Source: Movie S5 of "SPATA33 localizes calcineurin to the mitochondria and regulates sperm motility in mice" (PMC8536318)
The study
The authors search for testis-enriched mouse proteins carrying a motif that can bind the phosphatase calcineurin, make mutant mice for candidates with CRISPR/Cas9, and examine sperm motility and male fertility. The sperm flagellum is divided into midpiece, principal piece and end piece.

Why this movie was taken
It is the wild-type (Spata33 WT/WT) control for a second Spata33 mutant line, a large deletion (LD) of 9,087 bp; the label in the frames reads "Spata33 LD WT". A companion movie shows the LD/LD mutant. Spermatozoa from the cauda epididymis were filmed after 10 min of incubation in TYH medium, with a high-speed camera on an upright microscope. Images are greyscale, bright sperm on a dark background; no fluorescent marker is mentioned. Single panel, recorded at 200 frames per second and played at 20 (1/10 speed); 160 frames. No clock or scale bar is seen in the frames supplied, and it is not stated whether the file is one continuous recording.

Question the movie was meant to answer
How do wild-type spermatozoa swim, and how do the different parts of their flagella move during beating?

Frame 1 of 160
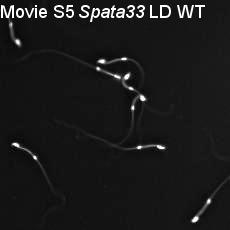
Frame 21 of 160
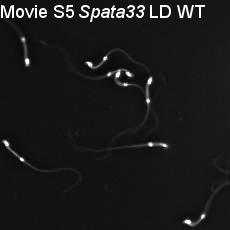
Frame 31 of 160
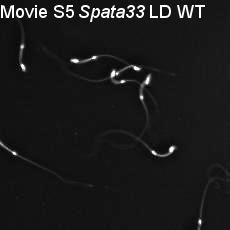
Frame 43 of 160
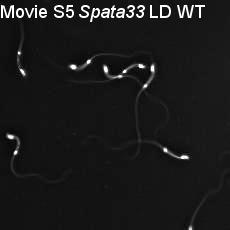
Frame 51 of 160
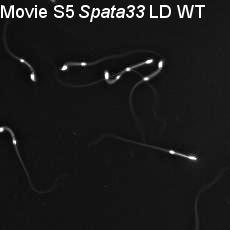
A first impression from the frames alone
The midpiece and proximal principal piece are biased to opposite sides, and the cell turns away from its midpiece hook. Seen: traced from tail to head, the midpiece always curves to the same side. It opens (for example near frames 41, 91, 114 and 146) and re-hooks without a clear reversal. From about frame 67 the proximal principal piece arches persistently to the opposite side while the distal flagellum changes shape. The flagellar axis just behind the annulus swings well over 90 degrees during the movie, in the sense of the principal-piece arch and opposite to the midpiece hook. Established: a non-zero mean flagellar curvature makes sperm follow curved paths, and mouse sperm beats can be asymmetric. Inference: sliding bias has opposite signs on the two sides of the annulus, and the principal piece dominates steering. The midpiece hook could be a passive counter-bend or an independently regulated bias. This refines the earlier idea of a single one-sided asymmetry, and it matters for a study asking what midpiece flexibility does.

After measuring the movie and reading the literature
Hooked sperm turns away from its midpiece bend
In one wild-type mouse sperm the front of the tail stays bent to one side while the next stretch arches the other way and the cell rotates with the second bend; opposed mean bends of this kind were already published for tethered mouse sperm, mutant sperm here show them too, and the wider claim that the rear bend does the steering failed my tests.

A mouse sperm tail has a stiff, mitochondria-wrapped midpiece and a long principal piece behind it. In this wild-type control one central sperm looks like a fish hook: the midpiece bends to one side, the tail just behind arches to the other, and the cell swings round. The first reader inferred opposite motor biases in the two regions and steering by the principal piece.

Two tests of the steering claim came out against it. Across 24 tracks, principal-piece bend adds nothing to the prediction of rotation once midpiece bend is held fixed (partial correlation 0.08), and when turning is taken from the head path it matches the principal piece in 13 of 24 tracks and the midpiece in 11. Motor sliding cannot be measured in these movies.

What is seen in the one cell is sound. Its midpiece bend was +95 +/- 11 deg and never changed sign in 80 sampled frames. The adjoining principal piece was bent the opposite way in 94% of samples, and in all of them from frame 66. Frames 41-65 are mistraced onto a neighbour and not used; the clearest stretch, 110-160, agrees. The cell rotated about 140-157 deg in 0.8 s in the principal-piece sense, and its head path agrees.

It is not special. Whole-track mean bends in the two regions had opposite signs in 24 of 24 tracks over six movies, though many are near zero, and chord rotation agreed with the principal piece in 19 of 24. Of seven long one-sided episodes in six cells, six have opposite bends and all seven rotate in the principal-piece sense; these include Tex43 and Spata33 knockout cells. I chose those episodes after measuring. Only one, a neighbour whose two bends ended on the same side, could tell the regions apart, and it was entangled.

The core is already in print: tethered mouse sperm have a mean shape curved anti-hook in the midpiece and pro-hook in the principal piece, and non-rolling mouse sperm circle. The source paper reports none of this. Its Fig. S7E does show about 10% of wild-type sperm scored as inflexible, so the hooked cell may be one of those, although its midpiece still opens and re-hooks.

I read it as an ordinary, strongly asymmetric sperm that did not roll during the clip. The principal-piece arch may be simply the counter-bend of the hook. Contact with neighbours is not excluded. What remains new is one unanchored example; a real test needs isolated, non-rolling sperm whose two regions bend to the same side.

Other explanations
1. PP arch is a passive or travelling-wave counter-bend of the midpiece hook, not a second bias. For: bends anticorrelated in most tracks (r about -0.3 to -0.8), windowed means rho about -0.8, whole-track means opposite in 24/24, PP adds nothing beyond midpiece (partial 0.08). Against: only late cell B, where midpiece went from +20 to -72 while PP (-33, -46) and chord rotation (-80, -390 deg/s) kept their sign; B is untracked in frames 72-104 and entangled, and its early head path turned the other way (+229). About 60%; compatible with the best explanation as its mechanism.
2. Opposite, separately regulated sliding biases across the annulus (first reader). Nothing here measures sliding. About 15%.
3. A is one of the wild-type sperm the authors would score as having an inflexible midpiece: Fig. S7E shows about 10% of WT/WT at 10 min. For: its midpiece never reverses. Against: it still opens and re-hooks by up to about 45 deg, at about 11 Hz. About 25%; compatible with the best explanation.
4. Contact with neighbours holds the hook or rotates the cell. A is entangled throughout. Against: similar slope in frames 1-40 (-197) and 110-160 (-195 deg/s) and less crowded knockout cells. About 15%, not excluded.
5. Mistracing: real for frames 41-65, excluded there. About 3%.
6. Temporal (second-harmonic) steering as in human sperm: not tested. About 15% as a contributor.

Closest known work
Nearest: PMC8159377 (Nandagiri et al., eLife 2021; opened at passages). Tethered mouse sperm, 5 wild-type and 5 knockout: the time-averaged shape of most is concave anti-hook in the midpiece and pro-hook in the principal piece, and the authors say the bias is not uniform along the flagellum; one knockout is the exception. SAME: opposite mean bends in the two regions, in both genotypes. DIFFERENT: cells tethered at the head; the passages read do not relate the split to turning.
PMC4354980 (Babcock et al. 2014; opened): non-rolling mouse sperm circle, right cheek down CCW and left cheek down CW, more than 50 cells without exception. DIFFERENT: not split by region in the passages read.
PMC6023239 (opened): absence of rolling gives circular paths in mouse and bull. PMC7136151 (opened): KIF9 mutant sperm bend mostly pro-hook and circle. PMC5680276 (opened): human sperm rotation follows the second harmonic, weakly the mean curvature.
LEFT AS NEW: one unanchored wild-type cell with this shape that rotates in the principal-piece sense.

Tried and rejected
PP as the independent steering region: rejected as a general claim (partial 0.08; head path 13/24). Window analysis kept only as description: clear-bias 32-frame windows were opposite in 31/32, turned with PP in 27/32 and with midpiece in 6/32; PP coefficient 5.0 [1.5, 8.3], but [-0.3, 10.0] in 40-frame windows without A. A circular-shift null gave 0.56 agreement against 0.81 observed in 31 windows from 17 tracks, which shows association, not cause, and windows hold only about two beats. Special to wild type: rejected, knockout cells show it. Every cell strongly biased: rejected, most average near zero. Failed runs redone: checks. Duplicate, very short and label-covered tracks dropped; cell E's PP-axis rotation of +380 deg is a trace artefact in its excluded frames. Naming sides by the head hook was not attempted at 230 px. Searches on calcium or calcineurin and bend direction found nothing closer.

